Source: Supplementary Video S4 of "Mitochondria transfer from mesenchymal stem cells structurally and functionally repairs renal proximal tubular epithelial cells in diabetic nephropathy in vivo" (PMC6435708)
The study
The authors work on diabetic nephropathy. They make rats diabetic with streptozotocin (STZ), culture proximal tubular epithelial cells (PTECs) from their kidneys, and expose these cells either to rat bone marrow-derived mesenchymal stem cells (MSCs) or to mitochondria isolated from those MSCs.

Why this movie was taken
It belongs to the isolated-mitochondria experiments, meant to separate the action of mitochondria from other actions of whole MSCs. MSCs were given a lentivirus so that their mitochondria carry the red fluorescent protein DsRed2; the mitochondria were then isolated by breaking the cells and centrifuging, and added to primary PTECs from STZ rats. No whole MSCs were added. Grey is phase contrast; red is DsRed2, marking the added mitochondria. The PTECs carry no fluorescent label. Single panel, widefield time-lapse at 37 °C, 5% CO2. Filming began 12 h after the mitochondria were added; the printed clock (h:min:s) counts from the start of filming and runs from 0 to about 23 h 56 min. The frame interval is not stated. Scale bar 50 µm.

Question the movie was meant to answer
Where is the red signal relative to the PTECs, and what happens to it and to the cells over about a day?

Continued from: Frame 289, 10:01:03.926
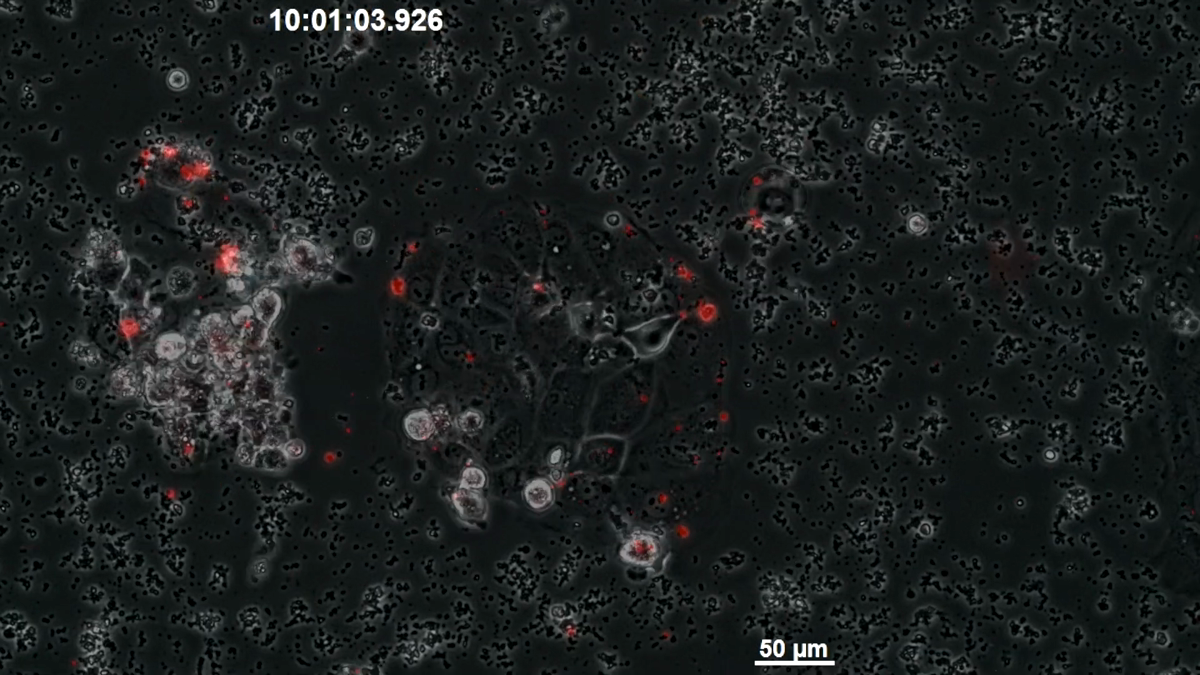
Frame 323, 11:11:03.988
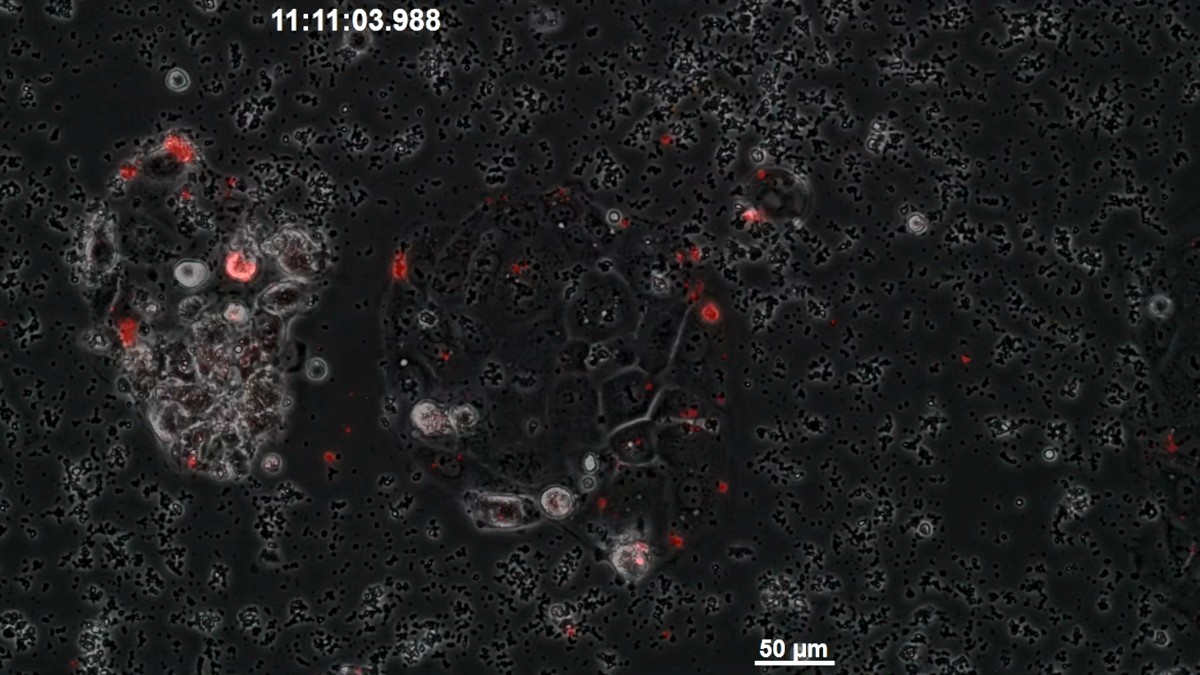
The piled PTECs are spreading and re-forming contacts again, so much of this group is evidently still alive. From about 10:26 its lower granular mass flattens into a cobbled patch with visible cell borders. An elongated cell spans the thinning neck along a smooth concave edge, consistent with actomyosin tension between adhesions; the neck is being bridged, correcting the earlier impression of separation. At the island's lower edge, the two unequal bodies give way to one flattened, elongated cell by 10:51, supporting blebbing or overlap over division.

The upper group's large DsRed2 clump becomes a crescent around a rounded body, clearest after 10:51. Partial engulfment or surface wrapping could produce this. On the island's flank facing the group, a punctum and clump roughly 25 µm apart draw together, mostly by 10:31, and appear joined by 11:11, as expected if the margin carries and collects them.

The motile cell stays put with its DsRed2, partly re-spreading. The piled cells' diffuse signal is hard to interpret because background also rises.

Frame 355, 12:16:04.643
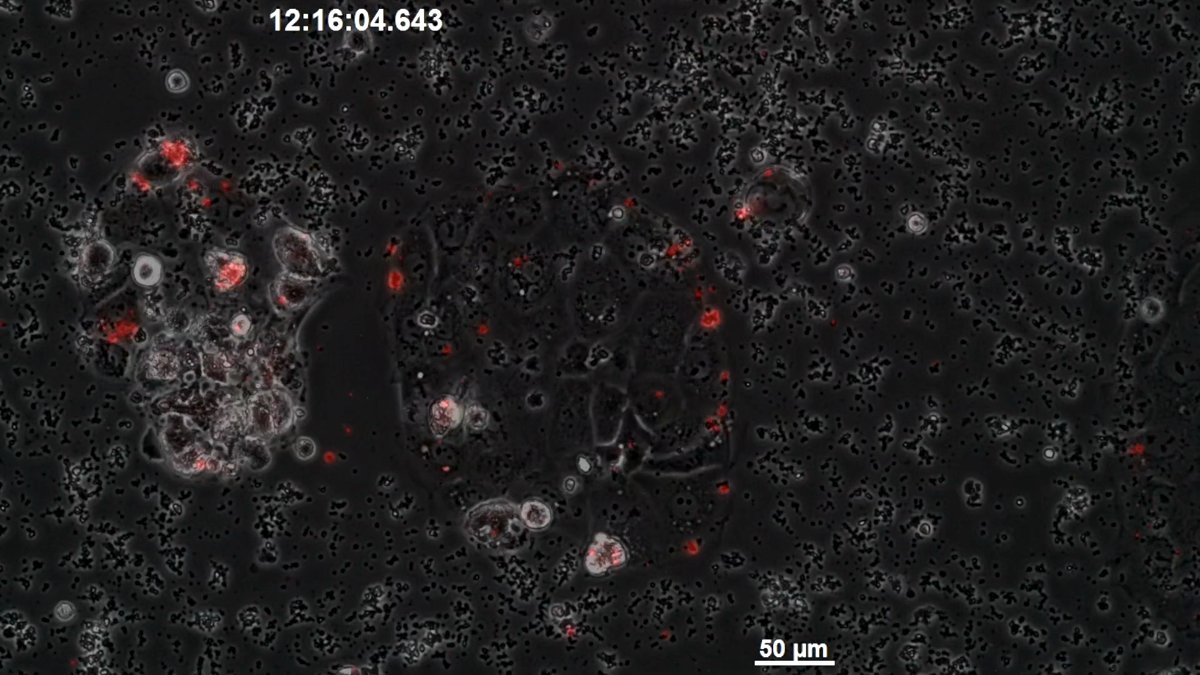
The piled PTECs keep recovering attachment. Their lower cells still round and bulge, but from about 11:56 the smooth concave margin bridging the neck bows farther toward the island, consistent with a spreading cell under actomyosin tension.

The group's large DsRed2 clump opens from a crescent into a ring, then by 11:41 into patches within a granular, shape-changing body. This looks more like a cell carrying the material than inert debris being wrapped, though surface coating is possible. New DsRed2 spots also appear at 11:56 on a neighbouring cell and a rounded island cell, and remain. A labelled body passing through at 11:31 shows that material still circulates, but their source is unseen.

The motile cell looks double from 11:41 to 12:06, then forms one lobed body with several puncta, favouring blebbing over division. On the island's flank, the apparently joined punctum and clump separate again, so they had not merged.

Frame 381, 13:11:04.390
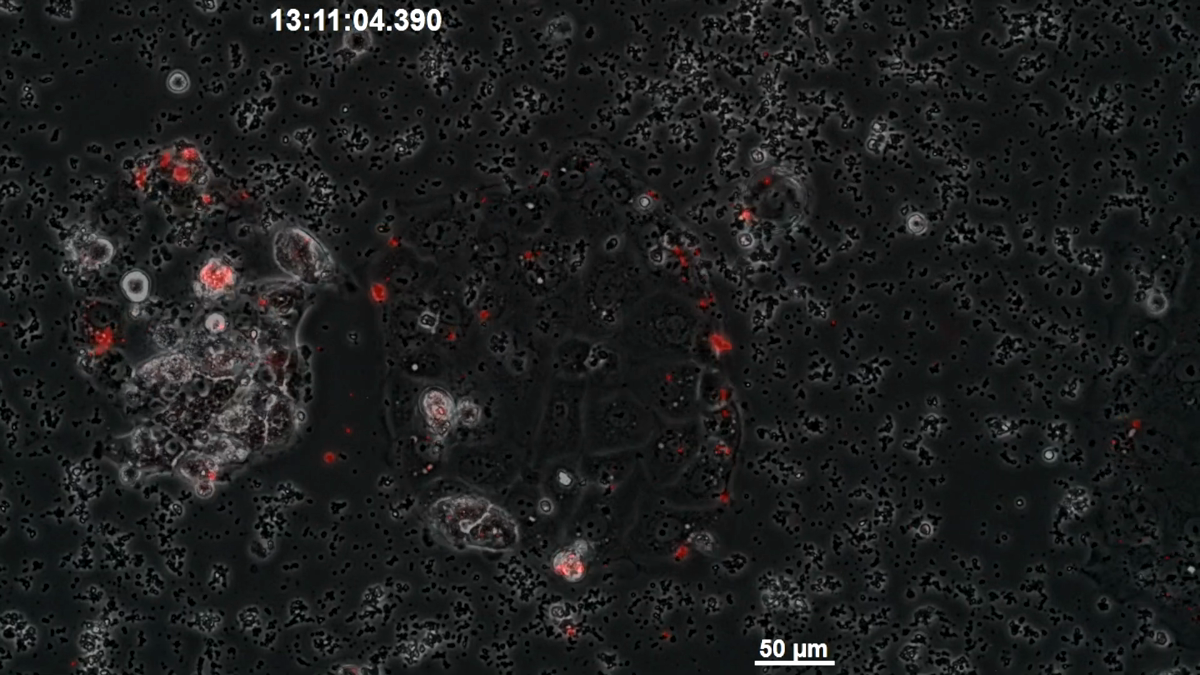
The PTECs are re-spreading in both groups, and the DsRed2 they hold is being rearranged with them. Inside the island, a cell strung out by taut, concave processes at 12:26 fills its gap by 12:46, leaving polygonal neighbours with straight shared borders. New adhesions and actin protrusion probably restored this. The piled group's lower cells likewise flatten, mostly by 12:46, into a cobbled patch with clear junction-like edges.

The motile cell crawls again, about 25 µm mostly between 12:26 and 12:46, then rounds up with its DsRed2 retained. On the island's flank, the clump moves about 13 µm outward toward the piled group, while puncta on the bare ground between them stay put, so the cell margin rather than flow carries it.

On the group's uppermost cell, one clump separates into several patches, while the lower DsRed2-bearing body becomes compact and almost filled with signal. Both patterns fit cell-held cargo, yet neither proves internalisation, and no mitochondrial network appears. The sphere beside the island's lower cell joins its outline by 12:46; overlap or close adhesion is likelier than fusion.

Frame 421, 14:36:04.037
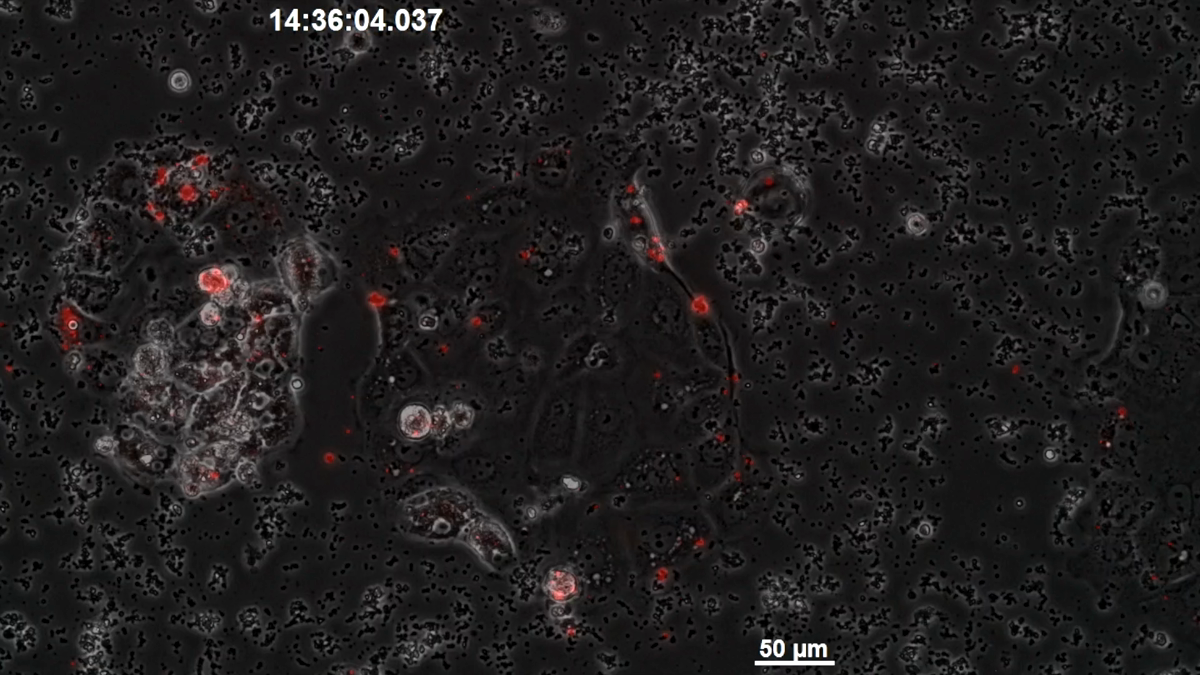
The PTECs are contracting along one stretch of margin while spreading elsewhere, and their DsRed2 cargo follows both movements. At the island's outer margin, away from the piled group, a cell narrows into a spindle and a taut, concave edge replaces the broad margin, mostly between 14:11 and 14:16. The large clump is drawn about 25 µm along and inward and ends on this edge, with several puncta on the spindle. Loss of adhesion under actomyosin tension is likely, and the movement confirms firm attachment, not uptake.

On the piled group's outer side, rounded cells flatten from 13:51, and a DsRed2 patch moves about 20 µm outward with the spreading edge. The uppermost cell spreads enough to show a probable nucleus, with faint fine speckles around it beside the bright clumps. Dispersed internal cargo or autofluorescent lysosomes could explain these; no network is visible.

The lower patch partly rounds up again. The motile cell appears double from 13:26, then becomes one lobed body by 14:36, again favouring blebbing.

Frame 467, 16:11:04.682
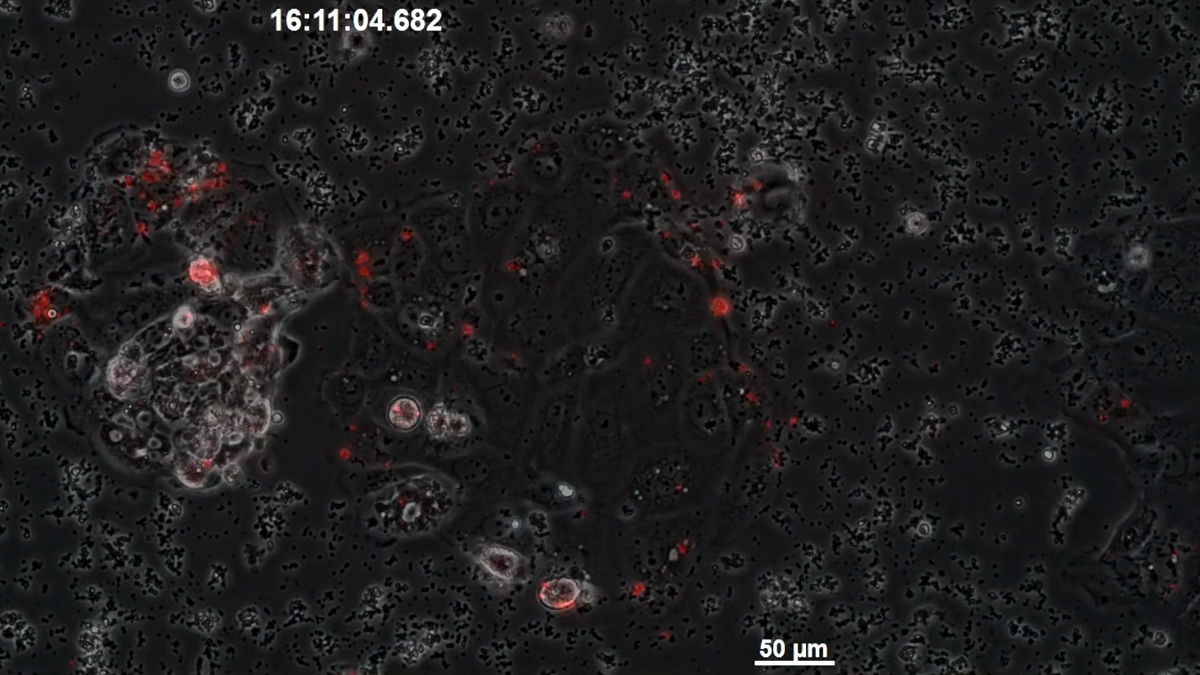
The PTECs are breaking up and spreading their DsRed2 cargo as they extend again. On the island flank facing the piled group, the clump stays compact until 15:41, then becomes a string of patches about 30 µm long by 16:11. Meanwhile, a thin margin advances and a punctum on the formerly bare ground beside it shifts about 10 µm inward after 15:56. Retrograde membrane flow could carry it, whether on or inside the cell. At the outer margin, the spindle and taut edge relax from 14:51, scattering puncta over a re-spread area, so that contraction was temporary.

The piled group's uppermost cell also subdivides its clumps into many smaller spots. Surface disaggregation or sorting into endosomes would fit; no network forms. Below it, cells on the outer side of the lower patch flatten until several nuclei are visible, while a granular heap persists and cells at the gap margin bulge by 16:11.

The motile cell collects new cargo: a DsRed2 punctum that had lain on the ground outside it since the start is drawn about 5 µm toward it from 15:09 and merges with its outline at 15:41. This is the most direct capture so far, although engulfment and surface binding look alike. The cell becomes an oval with DsRed2 mostly along its rim, weakening the earlier argument for internalisation. The island's joined lower bodies separate by 14:51, favouring two adhering cells over one blebbing cell.

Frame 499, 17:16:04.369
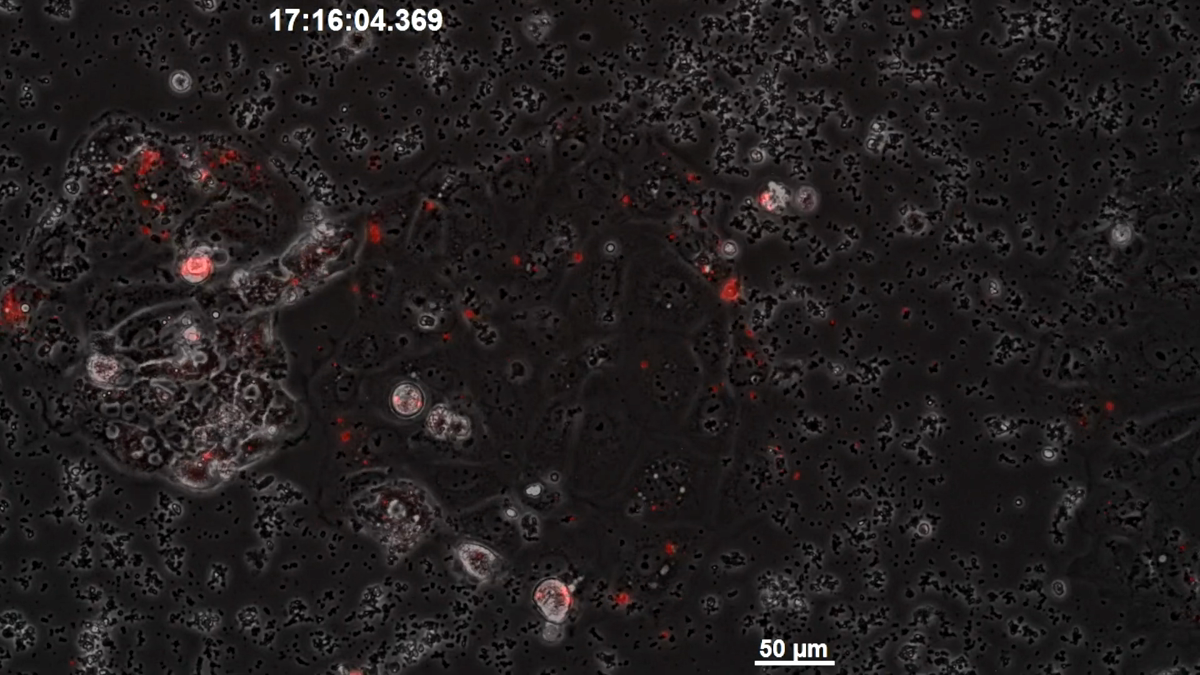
The piled group's PTECs are reorganising their attachments. The cell column at the neck swings away from the lower patch and stretches toward the island, mostly by 16:46; its tip advances about 20–25 µm and by 17:16 nearly meets the island's DsRed2 clump. That clump has regathered from a string, so its dispersal was temporary, but no transfer is visible. The earlier bridge is thus largely undone. Below it, the lower cells flatten again into a cobbled patch with a convex margin, as expected if tension across the neck has eased.

The DsRed2 patch on the group's outer side moves steadily outward about 20 µm together with a small bead beside it, while nearby ground particles stay put, favouring transport by a spreading margin. The compact DsRed2-filled body gains pale, bleb-like bulges, suggesting stress or death.

The isolated body condenses between 16:31 and 16:46, with DsRed2 on one side. The motile cell rounds again, its signal uneven, so uptake remains unresolved.

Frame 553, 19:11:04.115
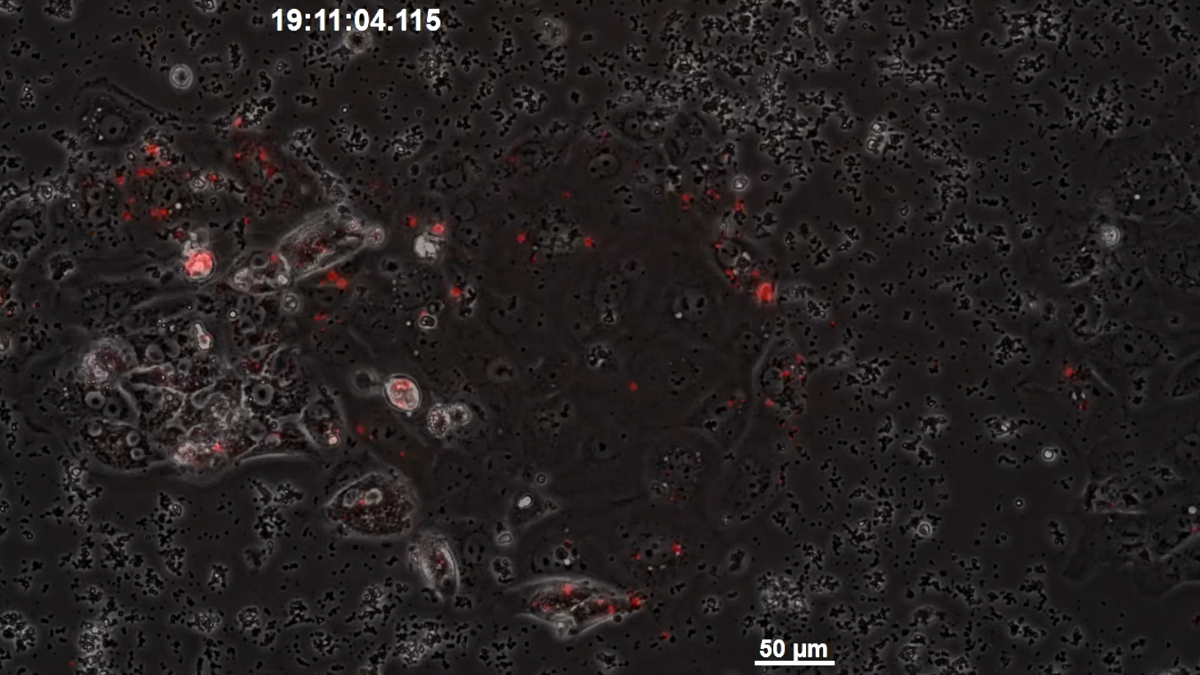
The PTECs are spreading out in both groups and the boundary between them is closing. The upper group loses its bright rim and flattens into thin cells, while the lower patch pushes its convex margin toward the island until the edge blends into the sheet, mostly by 18:31. Lamellar protrusion and renewed contact probably drive this.

The DsRed2 clump on the island's near flank travels about 35–40 µm toward the piled group, passing beneath the neck column, then splits by 18:51; the outer-margin clump moves about 20 µm the opposite way. Each thus moves away from the island's centre, as expected if cargo rides with the spreading margins on both sides rather than drifting with flow.

The motile cell flattens from 17:56 into a spindle and meets a neighbouring punctum. Its rim signal becomes several discrete spots across the cell body, consistent with endosomes or surface clumps; no network forms.

The isolated body shifts at 18:31 and leaves its place by 18:51, when a similar bright, lobed body with a DsRed2 cap lies over the island's opposite flank, roughly 200 µm away. They are probably the same: it detached and drifted, which weakens the idea of a healthy adherent cell.

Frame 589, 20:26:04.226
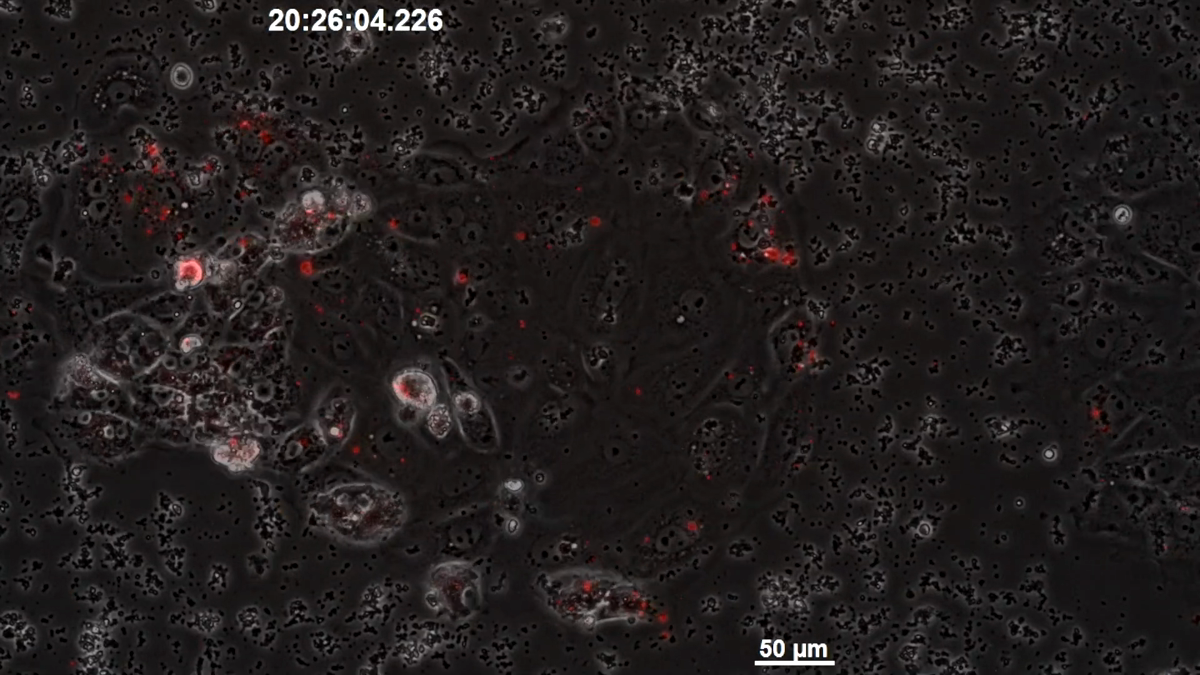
The piled group's lower PTECs are pulling back under tension after their spread, so the earlier closing of the boundary with the island was partly temporary. Their smooth lower edge persists until about 20:11. By 20:26 it has given way, leaving a lobed, rounded DsRed2-bearing body over the newly narrowed edge and an elongated cell apart on the island side. Local adhesion loss under actomyosin contraction would explain this; rounding or blebbing death is also possible.

The drifting lobed body reaches the neck column by 19:16 and sticks; it is now the largest of the pale spheres there, and DsRed2 spots lie beneath it on the column. A condensed body can therefore deliver labelled material, and DsRed2 on a cell need not have come as free mitochondria. The column shortens, and the DsRed2 clump beside it compacts and moves about 20 µm farther toward the group. The outer-margin clump moves about 20 µm along that margin, then spreads into a string. Both remain cell-associated, with uptake unresolved.

The DsRed2-filled body tightens into a smooth sphere. The rounded cell that has long sat in the island's near edge enlarges while its signal shifts to one side, perhaps swelling. The motile cell keeps discrete spots, not a network.

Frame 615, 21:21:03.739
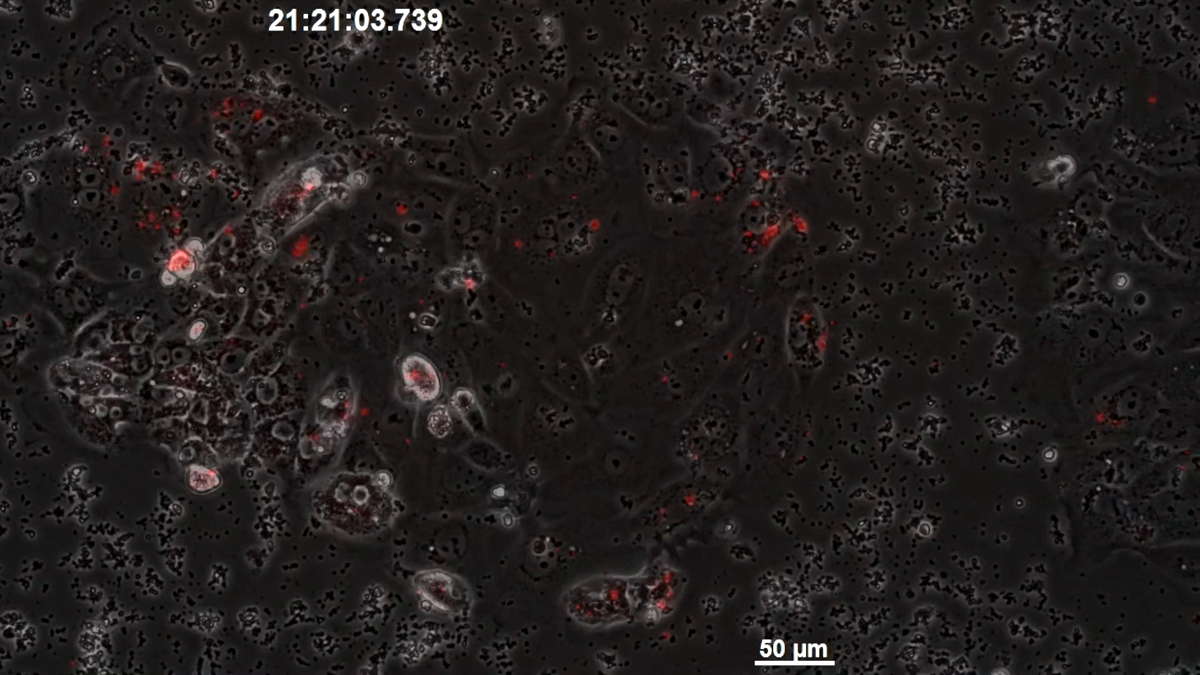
The piled group's lower PTECs are flattening again while a rounded DsRed2-bearing body is pushed out of their edge. Between 20:41 and 20:51 the patch opens into a cobbled sheet with visible borders. The body, lobed at first, shrinks and ends roughly 25 µm outward, almost clear of the group. Extrusion of a dying cell by spreading neighbours would fit, favouring death over simple contraction, though no death marker is present.

The compact DsRed2-filled sphere regains pale blebs, mainly by 21:21, so its smooth rounding was transient. A taut, straight strand joins it to the neck column from 20:51, and the column narrows along that line, consistent with tension. The clump beside the column splits, then regathers about 15 µm farther up.

The motile cell shortens into two lobes from about 20:41, its spots gathering into larger patches. The rounded cell in the island's near edge becomes oval, with its signal more central, which argues against progressive swelling. Uptake remains unresolved, and no network appears.

